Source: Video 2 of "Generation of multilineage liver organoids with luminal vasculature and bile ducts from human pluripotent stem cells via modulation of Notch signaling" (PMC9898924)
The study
The authors build liver organoids from three cell types, all derived from human pluripotent stem cells (embryonic stem cell line BG01): hepatic endoderm, endothelial cells and hepatic stellate cell-like cells. They test how the stellate-like cells and the timing of Notch inhibition affect the tissue that forms.

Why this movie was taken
To examine the endothelial networks of a living organoid in vitro. The organoid type is mLO(-DAPT/D3): the Notch inhibitor DAPT was in the medium for the first 3 days of a 16-day differentiation, then left out. The organoid was placed in a glass-bottom slide in medium containing 20 µg/ml rhodamine-conjugated UEA-I (red), a plant lectin that binds human endothelial cells, and filmed live on a confocal microscope. The grey background appears to be transmitted light (not stated). Single panel, 10 frames. The frame interval is not given; the matching figure is labelled in seconds. The legend gives a 100 µm scale bar, but none is visible in the first and last frames.

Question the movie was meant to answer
Where does the red lectin signal appear in the organoid, and does its distribution or brightness change over time?

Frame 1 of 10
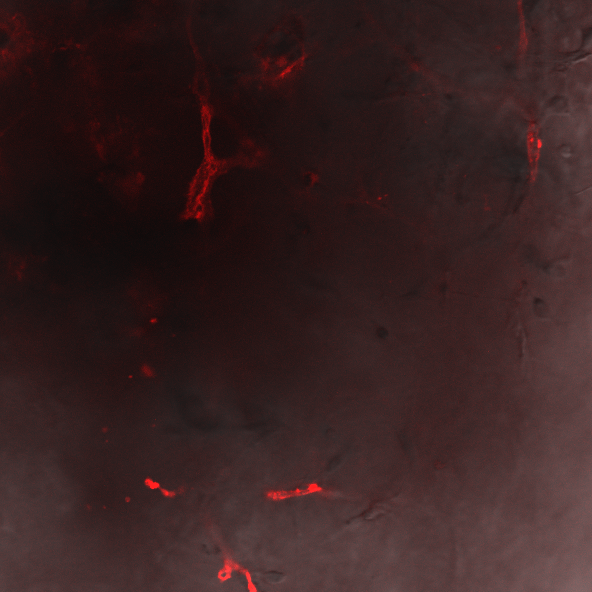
Within this organoid, endothelial cells derived from human stem cells have assembled into branched cords or tubes amid hepatic cells and stellate-like cells. UEA-I reports them by binding fucose-bearing sugars on the human endothelial surface. Endothelial cells normally join end to end, sprout and open lumens, while stellate cells, the liver's pericytes, support them. Notch signalling restrains sprouting in other vascular beds and steers hepatic progenitors toward bile-duct fate, so brief early DAPT treatment could shape both compartments; this movie alone cannot test that.

The network is already formed and labelled. In the dense, light-blocking tissue, one vessel splits at a Y-junction, and lectin lines its two edges with a dimmer strip between, as expected if the endothelium encloses a lumen, though a single optical section cannot prove it. Shorter segments and a small ring near the thinner margin are probably parts of vessels crossing the focal plane, the ring perhaps one cut across. Their stronger signal may reflect easier lectin access or less light loss rather than more endothelium. Bright puncta could be internalised lectin or debris.

With no heart to drive flow, lectin must arrive by diffusion or through open vessel ends. The coming frames test whether labelling spreads, strengthens or stays put.

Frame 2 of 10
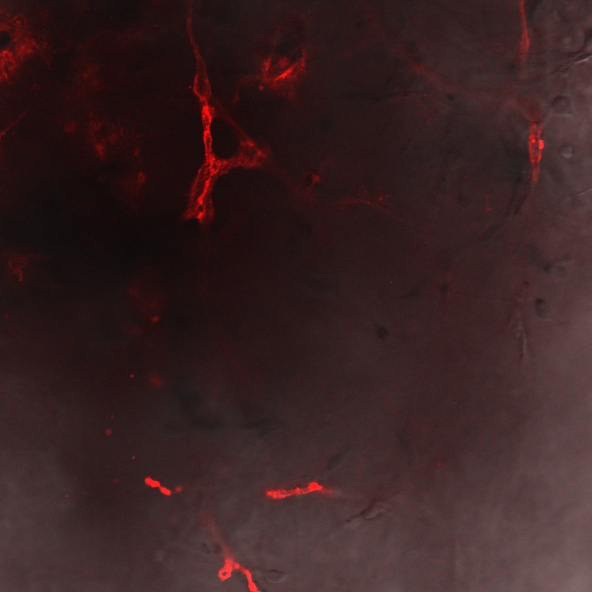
The endothelium deep in the organoid now carries a stronger UEA-I signal, while the network keeps its layout. The Y-shaped vessel brightens along its walls, its side branch sharpens, and the narrow segment leading into the junction shows two labelled edges around a dim centre, extending the evidence for a lumen. A faint strand now links the side branch back to the upper vessel, so the endothelial cells probably form a closed mesh here rather than a simple fork.

Lectin diffusing inward and binding more fucosylated sites could explain the broad gain. A focal or tissue shift explains other changes better: the unlabelled tissue texture changes too, some bright puncta vanish while others appear, and a blurred bead at the end of a marginal segment sharpens. Lectin binding would not alter unlabelled tissue, so both causes stay open. Building a new branch would normally take hours (sprouts in one engineered tissue advanced about 17 µm per hour, PMC4673462), so the strand is more likely revealed than newly grown, although the interval is unknown.

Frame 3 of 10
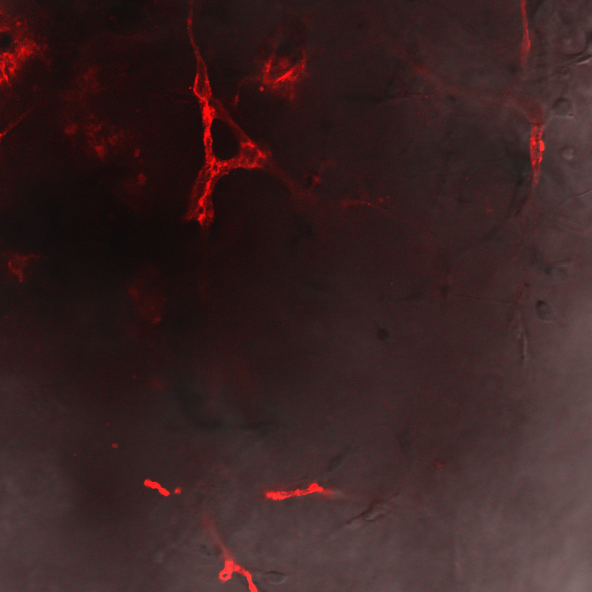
Most of the deep endothelium keeps gaining UEA-I signal, and the strand suspected earlier is now a clear link, so these endothelial cells form a closed mesh around an unlabelled gap. The link brightened along its whole length at once, without an advancing tip, which favours an existing vessel becoming labelled or better focused over a new sprout. Beyond the side branch, a faint continuation runs toward a thin fragment deeper in the tissue, so segments that looked separate may belong to one network.

In the widened part of the vessel above the mesh, both walls brighten while the centre stays dim. Lectin is therefore held at the endothelial surface rather than visibly filling a lumen. The mesh gap also stays dark, as expected if neighbouring cells bind little lectin.

The gain is not universal. The outer wall of the lower limb, on the side away from the mesh, loses roughly a sixth of its signal while its other wall still brightens. Accumulating lectin would not dim one wall of a vessel, but a tilted vessel moving through the optical section would. Binding may still add signal elsewhere, yet it is not a sufficient explanation.

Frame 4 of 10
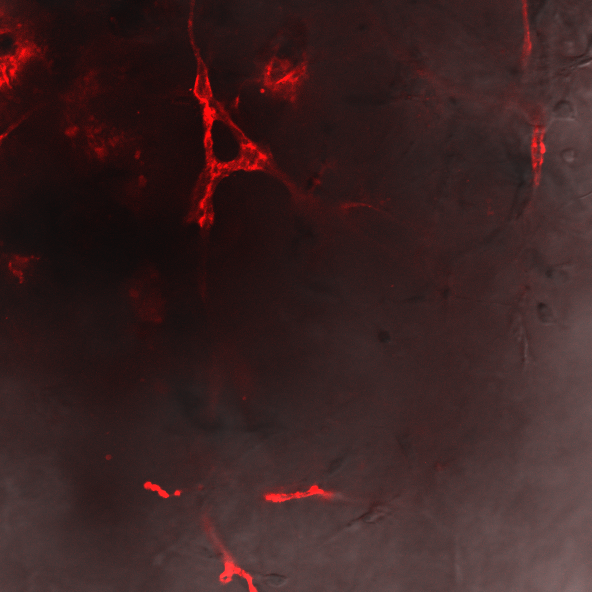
The endothelial mesh keeps its connections while UEA-I signal redistributes within it, so the cells show no remodelling and the optical section is probably moving through them. The link closing the mesh and the thickened node beside it each gain about a third, and the strand leaving the side branch runs more convincingly toward the fragment deeper in the tissue, strengthening the case for one network. Meanwhile the mesh limb opposite the link holds steady, and both walls of the lower limb dim slightly. A faint tail below that limb is easier to follow, probably a vessel leaving the focal plane; no advancing tip shows that it is growing.

Near the margin, a blurred strand leading away from the small ring sharpens, while the ring shows less of its dark centre and the tissue shifts slightly. A different optical level through the same vessel explains that better than a closing lumen. Gains and losses side by side now favour focal drift over lectin binding alone.

The mesh gap stays dark, so signal remains confined to endothelium there. One isolated punctum has moved, as loose debris or a free cell fragment might.

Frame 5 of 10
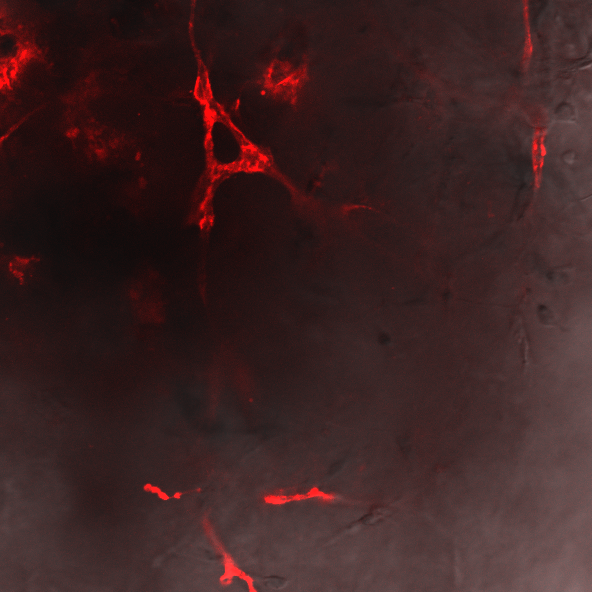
The endothelial network keeps its architecture while UEA-I signal rises along one side of the mesh and falls below it. The link and the thickened node gain roughly a quarter, the limb opposite the link is unchanged, and both walls of the lower limb dim for a second interval. Lectin binding to a fixed set of surface sugars would slow to a plateau, not reverse in one vessel, so a shifting optical level through tilted vessels is the better reading. The link resolves into a sharper edge, and the side branch runs almost continuously into the deeper fragment, supporting the idea that they are one vessel dipping through the section. The mesh gap and the centre of the widened vessel stay darker than the labelled walls, so lectin is still concentrated on endothelium.

Near the margin, the short beaded segment now shows a fine thread reaching a punctum that was already beside it. This is probably a thin endothelial process or narrow vessel coming into focus; because its far end was visible before, growth is the weaker reading. Unlabelled cells shift slightly along with the vessels, so the tissue as a whole is drifting.

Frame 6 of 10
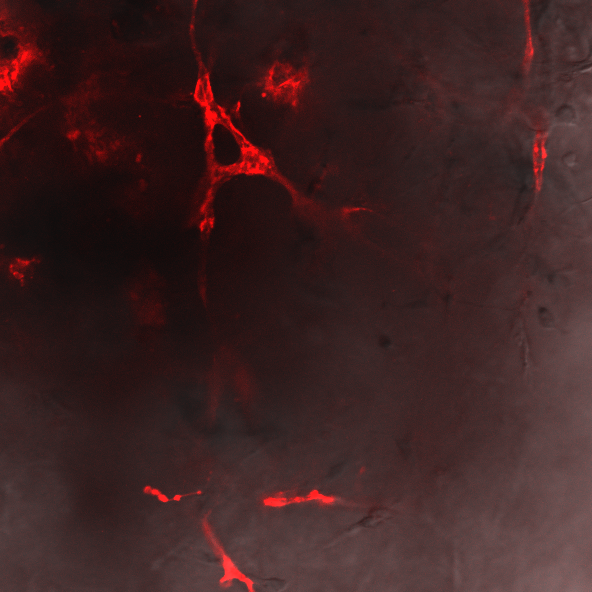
The endothelial cells keep the same network while the focal level through it creeps on, and areas losing UEA-I signal now about equal those gaining it. The tail below the lower limb, the side branch beyond the mesh and the link all read more clearly, yet the lower limb dims further and the mesh limb opposite the link starts to fade. Lectin binding alone should not dim walls in sequence, so focal drift is the leading explanation, with slow labelling possible beneath it.

The new level is informative. The link closing the mesh shows two labelled edges along part of its length, suggesting a narrow tube or two apposed endothelial processes. The thickened node beside it has a lacy pattern of small dark spots, probably unlabelled cell interiors outlined by surface lectin, or small lumens. Near the margin, the thread to the punctum is now continuous between the same two ends, supporting a pre-existing thin process. The mesh gap remains unlabelled.

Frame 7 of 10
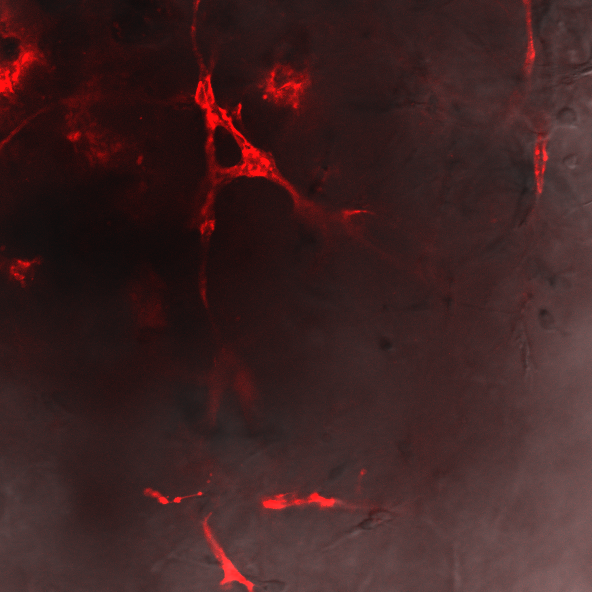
The endothelial network now appears to run farther than a single section showed. The tail below the lower limb is stronger, and a very faint thread continues from it to the diffuse forked strand nearer the margin, so these endothelial cells probably form one branching vessel that rises and dips through the focal plane. The fork was already visible, so a newly grown connection is less likely than one brought into view.

UEA-I signal changes in opposite directions within the same mesh. The link closing it shows its paired edges more clearly, supporting a narrow tube or two apposed processes, while the opposite limb softens and dims slightly. The beaded segment near the margin also loses signal at one end. Wholesale loss of lectin from selected walls is unlikely, so focal drift now explains this interval better than further binding, although slow labelling could continue beneath it. The mesh gap keeps its size and stays unlabelled, with no sign of remodelling.

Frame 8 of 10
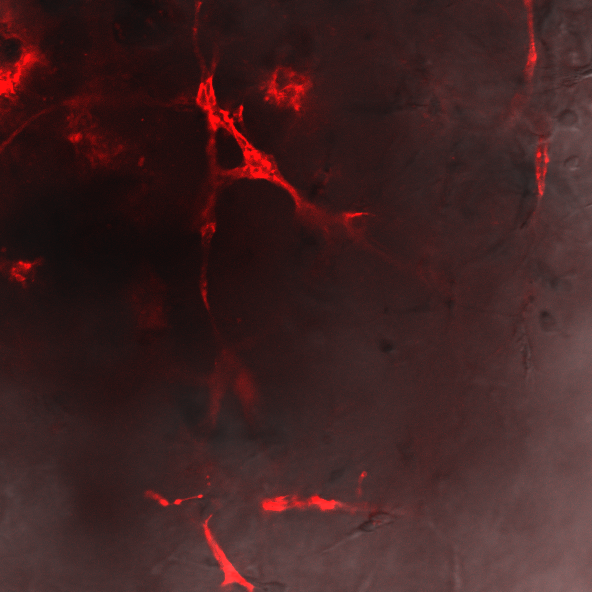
The endothelial cells keep the same mesh, but more of their connections enter view, so the network looks wider than before. Beyond the side branch, the fragment now joins a thin strand that continues toward the margin, and on the opposite side a faint band more nearly bridges the curved deep vessel and the top of the mesh. Both follow paths that were already hazily labelled and show no advancing tip, so these are probably existing vessels or processes, not new sprouts.

UEA-I signal again shifts in opposite directions. The side branch strengthens while the opposite limb of the mesh and the upper part of the lower limb fade further, continuing the previous interval's trend. A sustained, one-sided change fits a tilted network drifting through the focal plane better than lectin leaving selected cells, although bleaching could add to the fading. The mesh gap remains open and unlabelled, so nothing here indicates remodelling.

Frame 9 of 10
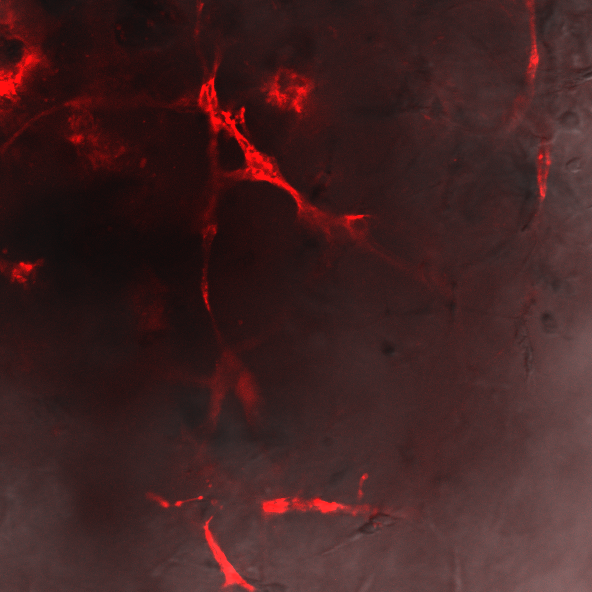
The endothelial cells now form a more continuous network, linking the mesh to vessels on both sides. The band from the curved deep vessel reaches the top of the mesh with only a faint stretch midway, and the thread below the lower limb runs into the forked strand, strengthening the case that they are one vessel. The fork itself is better defined, and faint arms leave it on either side, so it is probably a branching hub lying mostly outside the focal plane.

The limb of the mesh opposite the paired-edge link fades again, as does the short bridge where the side branch meets it. Above the mesh, the original process dims while a second process, diverging from the same widened vessel, gains signal, so the vessel probably branches there at two depths. These losses beside gains along whole paths fit continued focal drift through a tilted, pre-existing network; they do not resemble sprouts advancing from tips. UEA-I still outlines vessel walls and leaves the mesh gap dark, so local lectin binding cannot be judged from brightness alone here.

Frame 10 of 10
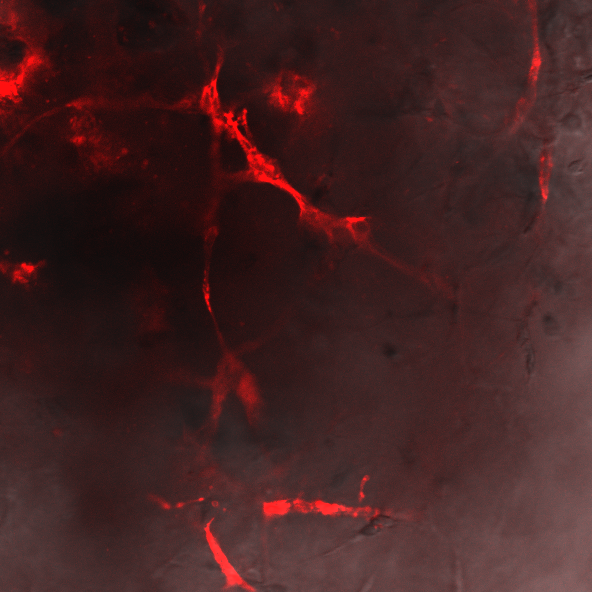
The endothelial cells end the movie with the same branching network, seen at a slightly different level. At the far end of the side branch, UEA-I now outlines a small dark centre more completely; it could be a lumen cut obliquely, a loop between two processes, or an unlabelled cell body. The strand beyond it reads more strongly toward the margin, and the forked hub and its arms are better defined, so both probably belong to the wider network.

The mesh limb opposite the paired-edge link keeps fading. Above the mesh, the original process has largely faded out near the vessel while the second one beside it brightens along its length, which again fits two branches at different depths rather than one regressing and one growing.

Across the movie, lectin stays concentrated on endothelial walls and leaves the mesh gap dark. Some of the early, broad brightening may be lectin binding, but vessel walls peak in turn, beginning with the lower limb and ending with the link and side branch, as expected when an optical section passes through an existing, tilted network. No sprouting, regression or flow is shown, and continuous, perfusable lumens remain unproven.

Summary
In this organoid, endothelial cells derived from human stem cells have built a branched network among unlabelled cells, presumably hepatic and stellate-like. UEA-I reports it by binding fucose-bearing sugars on their surface. No frame interval is given, so times are frame numbers.

The network already exists in frame 1, as a Y-shaped vessel with labelled edges and separate marginal segments. By frame 3 most deep walls are brighter and a link closes a mesh around an unlabelled gap, but one wall of the lower limb is already fading. Gains and losses then run side by side. By frame 10 the mesh connects to a curved deep vessel, a strand toward the margin and a forked hub, while the limb opposite the bright link has faded to a blurred band.

Vessel walls brighten and fade in turn: the lower limb peaks at frames 2–3, the opposite limb around frame 4, the thickened node at frames 8–9, and the side branch is still rising at frame 10. The unlabelled tissue texture also changes and drifts steadily. This resembles an optical section passing through a fixed, tilted network. No advancing sprout or flow is visible.

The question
The movie answers this partly. It clearly shows where UEA-I appears: along branched endothelial cords or tubes, in short marginal segments, irregular clusters and scattered puncta. In the deep vessels the signal is strongest at the edges, and the mesh gap stays dark (frames 3–10). The clusters need not be endothelial: this lectin also bound about a fifth of undifferentiated human embryonic stem cells in a study that included this cell line (PMC1182361).

Apparent distribution and brightness do change, but mostly because the level viewed changes. Opposing changes from frame 3 onward favour a shifting optical level; some lectin binding, especially in frames 1–3, remains possible. The paper's legend calls the experiment live perfusion, but lectin on vessel walls shows access to them, not flow through lumens.

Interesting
First, paired labelled edges run along the deep vessel (frame 1) and part of the closing link (frame 6). They could enclose lumens or mark two apposed processes. The paper's 3D movie of the same organoid type shows CD31-positive cells in a similarly branched, looped network extending through depth. I am moderately confident of tubes, less so of continuity. Z-stacks with apical (podocalyxin) and junctional (VE-cadherin) staining, plus dextran microinjection, would test this.

Second, an elongated cell with little lectin lies just beyond a marginal endothelial segment from frame 1. Labelled endothelium appears to reach it by frame 10, and a few lectin puncta lie on or in it from frame 7. It could be a stellate-like cell in a pericyte position that has taken up lectin, or an endothelial cell that binds little. Confidence in its identity is low. PDGFRβ, desmin and CD31 staining, or a reporter in the stellate-like cells, would distinguish these.

Third, a beaded marginal segment has a fine thread ending in a punctum (frame 6). It could be a thin endothelial process, a retracting bridge or fragmenting membrane. Confidence is low, because focus also changes its appearance: the beads sharpen and fade one after another. Timed z-stacks with a membrane reporter and a caspase dye would help.

